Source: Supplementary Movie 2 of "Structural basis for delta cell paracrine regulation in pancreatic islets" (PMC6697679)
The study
The authors examine the shape and calcium activity of somatostatin-secreting delta cells in pancreatic islets, and how these cells may act on neighbouring islet cells. Islets from SST-GCaMP3 mice, which express the calcium sensor GCaMP3 in delta cells, are transplanted into the anterior chamber of the eye of C57BL/6 mice and imaged about a month later in the living, anaesthetised host by two-photon microscopy.

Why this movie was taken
To record delta cells in one islet before and after glucose is injected intravenously (0.4 g/kg); insulin (0.25 U/kg) was given shortly beforehand to lower blood glucose. Single panel, GCaMP3 only, shown in false colour (apparently dark/purple for low signal to yellow for high; no colour key is given). Labels at top left: "basal", before glucose; "glucose", glucose injection; "3", a third, later analysis period. One islet volume was acquired per second; playback is 20 frames per second, and many frames in the file appear to be repeats. No clock is printed. Scale bar 30 µm.

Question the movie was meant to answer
Does delta cell calcium activity differ between the labelled periods, and if so how, when and in which cells?

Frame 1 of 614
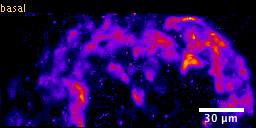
Delta cells, the somatostatin-secreting minority of the islet, form a discontinuous mantle around this graft, as is typical in mouse: GCaMP3-positive bodies and short extensions line its curved edge, with a few isolated ones further in. The dark interior is not empty; it is presumably packed with unlabelled beta cells, with alpha cells and capillaries also unseen. From other work, delta cells are electrically excitable: glucose metabolism raises ATP, closes K-ATP channels and depolarises the membrane, calcium enters through voltage-gated channels and is amplified by release from stores, and somatostatin is secreted to restrain nearby alpha and beta cells. Beta cells may also drive them through gap junctions and urocortin 3, and delta processes could carry the signal several cells away.

The experiment asks how this network responds when blood glucose, first lowered with insulin, is raised by intravenous injection. At this basal moment the delta cells are unequal: several along one flank of the mantle, one just beneath it and one on the opposite side give strong GCaMP3 signal, while many others are faint. Some may already be active at low glucose, but a single frame cannot separate high calcium from greater sensor expression, cell overlap or depth; only changes within the same cell will tell.

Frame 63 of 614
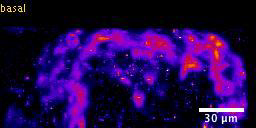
Under basal conditions the delta cells show no coordinated calcium rise. The strong GCaMP3 cell just beneath the mantle stays strong throughout, and the inner flank of the mantle also keeps a high signal while most other cells stay weaker. These persistent differences could reflect steady calcium or sensor expression, so they do not by themselves show activity. Small bright patches within several cells strengthen and weaken without spreading to neighbours. Independent, brief calcium entry or store release is possible, but the fluctuations are close to the noise and to the effect of tissue moving through the focal volume.

The outermost delta cell on the crest illustrates the problem: its signal falls and recovers, then the cell disappears, but the whole top edge of the islet is cut off at that moment, so this is displacement in the living eye rather than silencing. The baseline is therefore uneven and unsynchronised, and a convincing glucose response would need to outlast this flicker within identifiable cells.

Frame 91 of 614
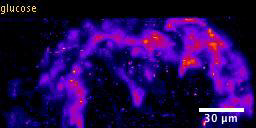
The delta cells enter the glucose period without a visible calcium response. The cell just beneath the mantle actually signals a little less than it did late in the basal period, and the flanks keep their earlier uneven pattern. That fits the delay expected at this point: glucose must reach the graft's capillaries, enter the cells and be metabolised before enough K-ATP channels close, and the prior insulin probably leaves the cells starting from low glucose.

The crest cell is back in view, though its top is still clipped, but it came and went repeatedly before the label changed as the islet shifted, so its return is not activation. One interior cell brightened briefly late in the basal period and faded by the next view. This may be a spontaneous calcium transient or movement through focus.

A deep delta cell shows a slender extension running roughly 20 µm toward the mantle, within the 2 to 27 µm known for mouse delta cell processes (PMC7909827), which would let it contact several unlabelled, presumably beta, cells.

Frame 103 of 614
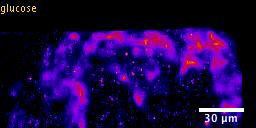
The delta cells still show no shared calcium rise early in the glucose period. The strong GCaMP3 cell beneath the mantle dims, recovers and dims again, ending about a sixth below its basal mean, and other delta cells have dimmed slightly too. That is the opposite of a glucose response: calcium may have dipped while glucose was still low after insulin, but bleaching or a small shift in depth would look the same. Probably only seconds have passed, so the silence may reflect the time needed for glucose delivery and metabolism rather than insensitivity. The crest cell flares, vanishes and returns as the islet moves, and is now cut off with the top of the graft, so it cannot be scored.

One small interior delta cell brightens on one side and briefly shows a ring about 10 µm wide around a dark centre, probably cytoplasm around a nucleus that excludes the sensor. Its signal then falls and flickers, so a local calcium transient is possible, but so is movement through focus.

The deep cell's extension breaks into segments, with a brighter patch at its outer part. That patch could be a varicosity or a second cell, so the earlier 20 µm single-process reading is less certain.

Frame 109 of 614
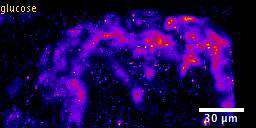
The delta cells still give no shared, lasting calcium response to glucose. The strong cell beneath the mantle brightens in two small patches, then falls back within moments to slightly below where it started. Its peak does not exceed the flicker it showed before glucose. The crest cell returns with strong signal, but only as the cut-off top of the graft comes back into view, so this is not activation. Only a few distinct volumes separate these views, probably a few seconds, so glucose-driven K-ATP closure may still be developing.

The deep cell's extension loses its bright outer patch, regains it and loses it again, ending as an almost continuous, evenly weak strand about 15 µm long that points at the cell body. This again favours one slender process over a second cell, although the join stays faint. The patch could be a local calcium rise in a varicosity, but a thin process slipping through focus would look the same. The small interior cell no longer shows its ring, which also fits a changed section through it.

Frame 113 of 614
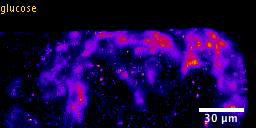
The delta cells still show no shared calcium rise, and the differences within the network point to independent flicker or movement rather than a glucose response. The strong cell beneath the mantle gains a slightly larger bright patch and holds it over the few volumes here, but stays within its earlier range. Meanwhile the deep cell body dims, and the small interior cell brightens at one point before fading to a weak, elongated profile. The crest cell is lost again with the cut-off top of the graft, so neither silencing nor activation can be inferred.

As the deep body dims, its strand appears to join it, with a bright patch back at the outer end. This strengthens the case for one cell with a long process, although the patch could still be a varicosity or simply a better-focused segment.

The same displacement uncovers more of the outer flank, where weak GCaMP3 signal surrounds a dark space about 8 µm wide: perhaps a delta cell's nucleus, or an unlabelled neighbour partly enclosed by delta cells.

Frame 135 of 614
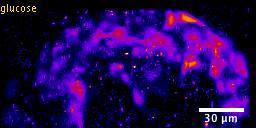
The delta cell network still shows no common calcium rise, although a few cells are now worth following. The crest cell comes back into the volume, is largely cut off once more, then returns with a somewhat broader strong region. The cell beneath the mantle also ends slightly stronger, but after dipping and recovering within its earlier range. A patch in the mid-mantle brightens and fades while its neighbours do not follow, as expected of local calcium flicker or noise rather than a spreading wave.

On the outer flank beyond the crest, one stretch of delta cell signal strengthens in the last two views. This could be the start of a glucose-driven response, but the tissue is shifting there too.

The deep cell's extension fades from view, then reappears in segments, ending in a bright swelling about 8 µm wide and 24 µm from the body. The swelling brightens without the body, so it may be a locally active varicosity, but its size reopens the possibility of a second small cell.

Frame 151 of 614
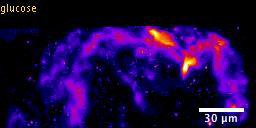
Delta cells now give the first convincing calcium rises of the glucose period, cell by cell rather than as one burst. The outer flank beyond the crest leads: one cell on its inner side flares, then bright patches appear in cells further along the flank. The crest cell also strengthens. The cell beneath the mantle follows, well above its earlier range and strongest in its tapered, inward-pointing process, and a mid-mantle cell then lights along its length. The graft barely shifts during the first rises, so displacement cannot easily explain them.

The flank falls back within a few volumes, while the last two cells stay high. The crest is cut off again. The opposite flank and deep cell do not join, suggesting unequal excitability or glucose delivery.

Timing fits K-ATP closure and voltage-gated calcium entry, perhaps with store release. The staggered order could reflect spread through unlabelled beta cells or independent thresholds. Calcium in the process could trigger somatostatin release away from the cell body, but release is not measured.

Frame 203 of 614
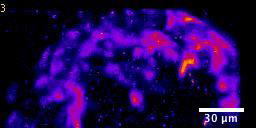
Delta cells now burst on every side of the graft, each with its own calcium time course. The mid-mantle cell and the cell beneath it drop together early on. The cell beneath then peaks twice more, about six recorded volumes apart, so this is a train of separate transients, with the peak shifting between tapered process and body.

The opposite flank, silent in the first wave, now responds strongly. An outer cell there flares first, then the mantle stretch leading to that flank lights over nearly 40 µm, its inner side follows over about 33 µm together with a cell on the flank beyond the crest, and a branched outer profile about 21 µm across fires last. Each is largely over within one to three volumes. Probably each burst is voltage-gated entry with store release, ended by clearance.

The cell beneath is lowest as period 3 begins, and brightens again at the end. In period 3 a low inner cell on the opposite flank fires twice in quick succession, overlapping with a mantle cell on the same side. The deep cell's outer swelling brightens before its body does, fitting either local calcium in a varicosity or two cells. The crest returns by displacement, so it remains unscored.

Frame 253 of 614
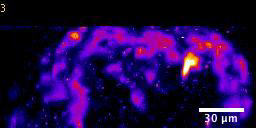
Delta cells in period 3 mostly fire in turn, each for one to a few volumes. Outer cells of the opposite flank flare first. The crest cell, a mid-mantle cell and the small cell under it then rise together. The low inner side of the opposite flank follows with a mantle cell on its own side, then the lower outer flank beyond the crest, then a wedge-shaped cell on the opposite flank. Finally the cell beneath the mantle rises in body and process, back to the height of its strongest earlier bursts. No wave crosses the islet, so tight coupling of the whole network is unlikely, but the joint rises suggest local shared input. Somatostatin output might then be smoothed across the islet.

The crest cell can be scored here because it stays in view through its rise and fall, although it is cut off again at the end.

The deep cell splits into two units. Its strand and inner part of the swelling burst along about 17 µm while the body stays at baseline. A few volumes later the body bursts with the strand at baseline, and it bursts again before the end. Two touching cells, or one cell with separately controlled calcium compartments, now fit better than a single calcium signal.

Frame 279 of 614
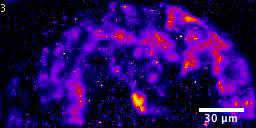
Delta cells keep firing one after another in period 3, and the deep cell body bursts again. The cell beneath the mantle first falls steeply from its peak to a moderate level and stays there, probably as its burst ends and calcium is pumped out of the cytosol and back into stores. A small cell under the mid-mantle then flares alone, as it did once before. Next, the stretch of outer flank nearest the crest bursts strongly over about 35 µm, probably spanning more than one cell, and has faded after two volumes. Last, the deep body brightens strongly while cells around it barely change and the graft hardly shifts, so focus is an unlikely cause.

The deep strand stays weak and its outer swelling shows only a small bright spot. This repeats the earlier split between body and strand: calcium may be confined to the body by weak coupling along a thin process, or the strand and swelling belong to another cell. The crest cell keeps a steady bright patch through most of the interval, so no new rise can be timed there.

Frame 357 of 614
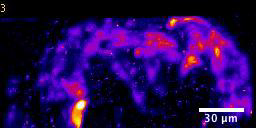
The delta cells now show that single cells fire repeatedly in period 3. The deep body peaks five times, at irregular intervals of roughly 4 to 12 recorded volumes. Its last bright and dim states occur at nearly the same graft position, so displacement cannot easily explain the cycle. Probably each burst opens voltage-gated channels, then calcium pumps and potassium currents end it until the membrane depolarises again.

Other cells keep their own timing. The crest cell flares through its whole profile and fades while in view. The outer edge of the flank beyond the crest then fires the strongest burst here, filling about 33 µm for a single volume. It coincides with one peak of the deep body, but the deep body's other peaks come without it, so this overlap is probably chance. A small outer cell on the opposite flank then brightens briefly, the small cell under the mid-mantle repeats its burst, and finally a cell low on the opposite flank's inner side reaches one of the strongest signals so far, while its neighbours barely change.

The deep outer swelling is faint when the body last peaks and brighter while the body is low, so the two are not locked together. A faint, continuous strand links them at the end, which fits either semi-independent calcium compartments or two touching cells.

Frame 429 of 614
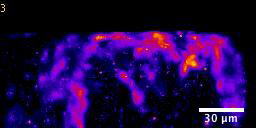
Delta cells keep bursting through the first half of this stretch, then fall quiet. The cell low on the inner side of the opposite flank returns to a moderate level within a few volumes, probably as pumps clear calcium from the cytosol. Patches low on the flank beyond the crest then flare together. Some volumes later a mid-mantle cell gives the strongest burst here, filling about 27 µm for a single volume and gone in the next. An outer cell on the opposite flank follows one volume later, and a small interior cell brightens after that. The first two of these areas have fired before, so these are probably repeat bursts.

After that no cell fires clearly for about fifteen recorded volumes. Only the crest cell's outer part brightens, partly cut off and therefore hard to score. Bursts seem to be becoming rarer, perhaps as glucose falls, though glucose is not measured.

The cell beneath the mantle stays within its moderate range. At the end the graft shifts, cutting off the crest cell, so brightening along the mantle's cut edge cannot be scored as calcium.

The deep body stays modest, and a nearly continuous strand links it to a small bright patch about 18 µm away, which leaves one cell or two in contact both possible.

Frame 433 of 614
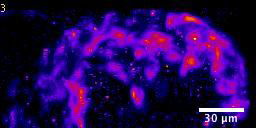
The delta cells show no new calcium burst here. Over roughly three distinct volumes, probably a few seconds, the graft settles back and the crest cell returns, with its strong outer edge coming into view as the cut-off top is restored. The mid-mantle's bright patch weakens during the same shift, supporting the earlier decision not to score that edge as calcium.

The cell beneath the mantle dims stepwise in both body and tapered process while keeping its shape. Calcium may be falling as pumps and exchangers clear it after a small rise, but the drop stays within its moderate range and a focus change could produce it.

The deep strand loses its bright outer patch and becomes a spindle about 15 µm long, separated from the body by a dark gap of about 5 µm. The body brightens only slightly. The apparent link therefore depends on the section through it, so it cannot show that strand and body are one cell.

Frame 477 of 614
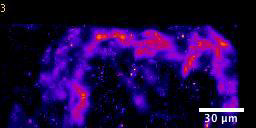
The delta cells fire again after the quiet stretch, but in a small, local run. The crest cell leads: its whole profile, about 22 µm, brightens and stays high for about three volumes while in view. As it starts to fall, two neighbouring patches low on the outer flank beyond the crest and a mid-mantle patch flare. Most of this fades by the next volume, the mid-mantle patch a little later. The graft barely moves laterally, which favours calcium over displacement, although a small depth change remains possible. Cells joining within a few volumes on one side could share an input, for instance from unlabelled beta cells, or overlap by chance. The opposite flank does not join.

A few volumes later the deep body gives a brief, moderate rise of its own. The small cell under the mid-mantle then brightens strongly at one end and falls back. It flared earlier too, so this is probably a repeat burst. The deep body brightens weakly again in the same few volumes. The cell beneath the mantle only fluctuates.

At the end the graft shifts, cutting off the crest cell and dimming the deep body as its strand is lost, so none of these losses shows silencing.

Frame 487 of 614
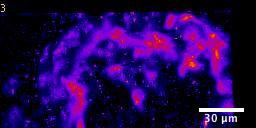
The delta cells give no clear calcium burst here. The cell beneath the mantle redistributes its strong signal from tapered process toward a broader body, but its overall level changes little and stays at or below its usual resting level. A different section through the cell explains this as well as a small calcium rise. Neighbouring mantle cells and the small cell under the mid-mantle strengthen briefly and fall back, with no lasting rise across the network. Neighbouring cells have fired in close succession before, so this silence suggests that such activity comes in short episodes with pauses between them.

The deep body recovers early and then stays almost level. Its outer swelling does not: it returns with the body, briefly joined by a continuous strand, fades almost completely when the graft top is cut off again, and comes back as the graft settles. Loss of the swelling with the body steady, and in step with displacement, points to sectioning: the swelling probably lies at a different depth and is more easily lost from the imaged volume. Its flicker therefore says little about calcium. The crest cell's strong signal reappears only as the cut-off top returns, so it is not a new activation.

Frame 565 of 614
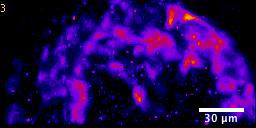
Delta cells beyond the crest burst in sequence down the flank. A cell next to the crest brightens first, with a modest rise in the cell beneath the mantle. The crest cell and the outer edge of the flank follow, and then its lower part, so activity shifts by about 30 µm in roughly five volumes. The graft barely moves laterally, favouring brief calcium entry followed by clearance. Spread between touching cells, or through unlabelled beta cells, could produce this order, as could chance. The opposite flank does not join.

The crest cell can be scored because it stays in view. Its inner part peaks with this run, rises again some volumes later and is moderately raised at the end, while the outer part varies less. This suggests repeated calcium rises, or two overlapping cells.

Later the small cell under the mid-mantle bursts strongly for two volumes together with a cell on the inner side of the flank beyond the crest. The deep body then rises alone for one volume while its swelling stays weak, again separating the two.

The dark space in the outer flank, about 9 µm wide, persists with GCaMP3 signal around it. An unlabelled cell partly wrapped by delta cells now seems more likely than a nucleus.

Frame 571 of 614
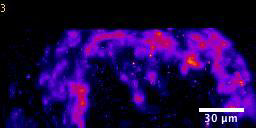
Delta cells low on the outer flank beyond the crest fire the largest local calcium burst so far. It starts as a local rise of moderate strength on the flank's inner side, then one view later reaches the display limit across about 25 µm of the lower flank, with a narrow, bright extension running up along the inner edge, nearly 40 µm in all. By the last view the flank is still in place but weak again apart from a small patch, so displacement cannot explain the burst. Probably voltage-gated entry, amplified by store release, was followed by rapid clearance. The inner cell that starts it also fired a few volumes ago, and spread from it to its neighbours is possible. More than one cell is likely involved, through contact or a shared input, although saturation hides the borders.

The bright ring encloses a dark centre about 7 µm wide, probably a nucleus that excludes GCaMP3, and distinct from the larger space higher up.

Elsewhere, delta cells barely change, so even this burst stays local. The crest cell is cut off again, not silenced.

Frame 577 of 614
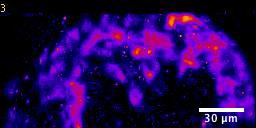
The small delta cell under the mid-mantle appears to begin another calcium rise. Its signal is only modest as the graft settles back, then strengthens at one end, and by the last view two bright patches span its roughly 12 µm profile while the mid-mantle just above barely changes. This cell has flared at least twice before, so this is probably a repeat burst, with calcium entry starting locally and spreading through the cell, although shifting focus could contribute. A small interior cell about 15 µm deeper brightens in the same last view. That could be shared input or chance, and one view is not enough to call it a burst.

The crest cell returns by displacement. Its inner arm then dims and recovers while the outer part stays strong, again suggesting separate calcium compartments or two overlapping cells, but the graft moves too.

The lower outer flank stays weak after its large burst, so that calcium rise has ended without a second peak visible here.

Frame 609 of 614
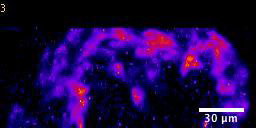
Delta cells are quiet over most of this stretch: no burst comparable to the recent flank event appears, only small, local rises. The small cell under the mid-mantle keeps one bright patch as the mid-mantle cell above it flares in a compact spot about 8 µm long; by the next view the spot has gone. Calcium entry may have been confined to part of each cell, and the overlap could be contact, shared input or chance. The deep strand brightens in the same volume while the body does not, again keeping the two apart. The deeper interior cell that brightened last time fades at once and later shows a ring around a dark centre again, so I cannot call that a burst.

The crest cell weakens as the graft shifts, then its inner arm brightens as the cell returns, and it is cut off again at the end. Part of that recovery is displacement, so a new calcium rise is uncertain. The cell beneath the mantle stays moderately strong.

Across the movie, clear bursts appear only after glucose, in scattered cells, and have become much rarer by now. That fits excitability that rises with glucose and then wanes, but insulin, movement and the lack of a control injection limit the comparison.

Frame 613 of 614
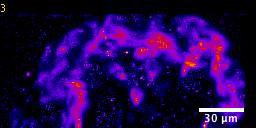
Delta cells end period 3 quiet, with only small local signal changes and no shared rise. The small cell under the mid-mantle brightens a little in a compact patch, then eases, while the mid-mantle cell stays moderate. The change stays within this cell's flicker, so it need not be a new burst, although the cell has fired repeatedly before. The interior cell about 15 µm deeper brightens slightly in the same view, as it did once before, but the graft shifts and only two new volumes are distinct here, so a shared input cannot be claimed.

The inner side of the outer flank then strengthens along roughly 15 µm. It could be calcium entry beginning, but it coincides with the cut-off top partly returning and has no later view to test it. The crest cell is still mostly cut off: only a weak arc of it shows, so its low signal says nothing about its calcium.

The deep strand returns as two segments without joining the body, leaving that link unresolved.

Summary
Delta cells form a patchy mantle around this graft, with a few cells and processes further inside. From other work, glucose metabolism closes their K-ATP channels, voltage-gated calcium entry follows, stores amplify it, and somatostatin is released to restrain alpha and beta cells (PMC7909827). GCaMP3 reports only the calcium step.

Under basal conditions (frames 1 to 86) the cells differed steadily in signal and flickered weakly. The glucose label appears at frame 87, and for at least 26 volumes the cells stayed the same or slightly dimmer, apart from one weak rise on the outer flank at 133. From 139 they burst: the flank beyond the crest, the cell beneath the mantle and a mid-mantle cell first (139 to 155), then the opposite flank and the adjoining mantle (163 to 179). In period 3 (from 189) scattered cells burst briefly and repeatedly, often at first (193 to 360), then rarely (after about 400), with one late, very large flank burst at 569. Every second frame is a different volume, so at one volume per second the movie covers at least five minutes, unless the label changes hide gaps.

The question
Yes, within this one islet. Counting calcium rises larger than about 45 µm² (and leaving out the crest, which moves in and out of view), there were none in 43 basal volumes, none clear in the first 26 glucose volumes, about one per volume from 139 to 188, half that early in period 3 (189 to 260), a third by 261 to 360 and about a tenth after 360. Activity therefore peaks late in the glucose period and wanes, as a glucose response that recovers would. Responders included both flanks, the crest cell, the cells beneath and along the mantle, and the deep cell. The network never rose together and resting signal between bursts did not rise, so this is episodic bursting rather than a sustained increase. Glucose cannot be given all the credit: the study's own movie of resting delta cells shows strong bursts without an injection, so the quiet baseline here may reflect the insulin. There is no control injection, and graft movement hides the crest cell at times.

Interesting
First, coupling looks local. Parts of the flank beyond the crest fire together or in quick sequence (139 to 145, 499 to 509, 567 to 569) and their signals correlate in period 3 (about 0.4 to 0.6, more than time-shifted signals do), while distant cells do not (about 0). Beta cells are known to excite delta cells through gap junctions (PMC5767697), so a local beta cell group could recruit neighbouring delta cells, though shared movement may add to the correlation. Confidence is moderate for local grouping, low for the mechanism. Gap-junction block or silencing of beta cells in islet slices would test it.

Second, the deep strand and the deep body fire separately. The strand burst alone at 217, and the body burst alone at 225, 249, 279 to 281 and repeatedly to 353, irregularly every 4 to 16 volumes. Either two cells touch here or one cell has separate calcium compartments, which would let release from a process be controlled apart from the body. I am fairly confident of the separation, not of which explanation holds. Sparse membrane labelling with fast volumetric calcium imaging would decide.

Third, delta cell signal persistently surrounds a dark space about 8 to 9 µm wide in the outer flank (113, 565). Delta cells may partly wrap an unlabelled cell, concentrating somatostatin on it. Confidence is low to moderate; a nucleus or capillary is possible. Nuclear, vessel, insulin and glucagon labelling of the same graft would identify it.

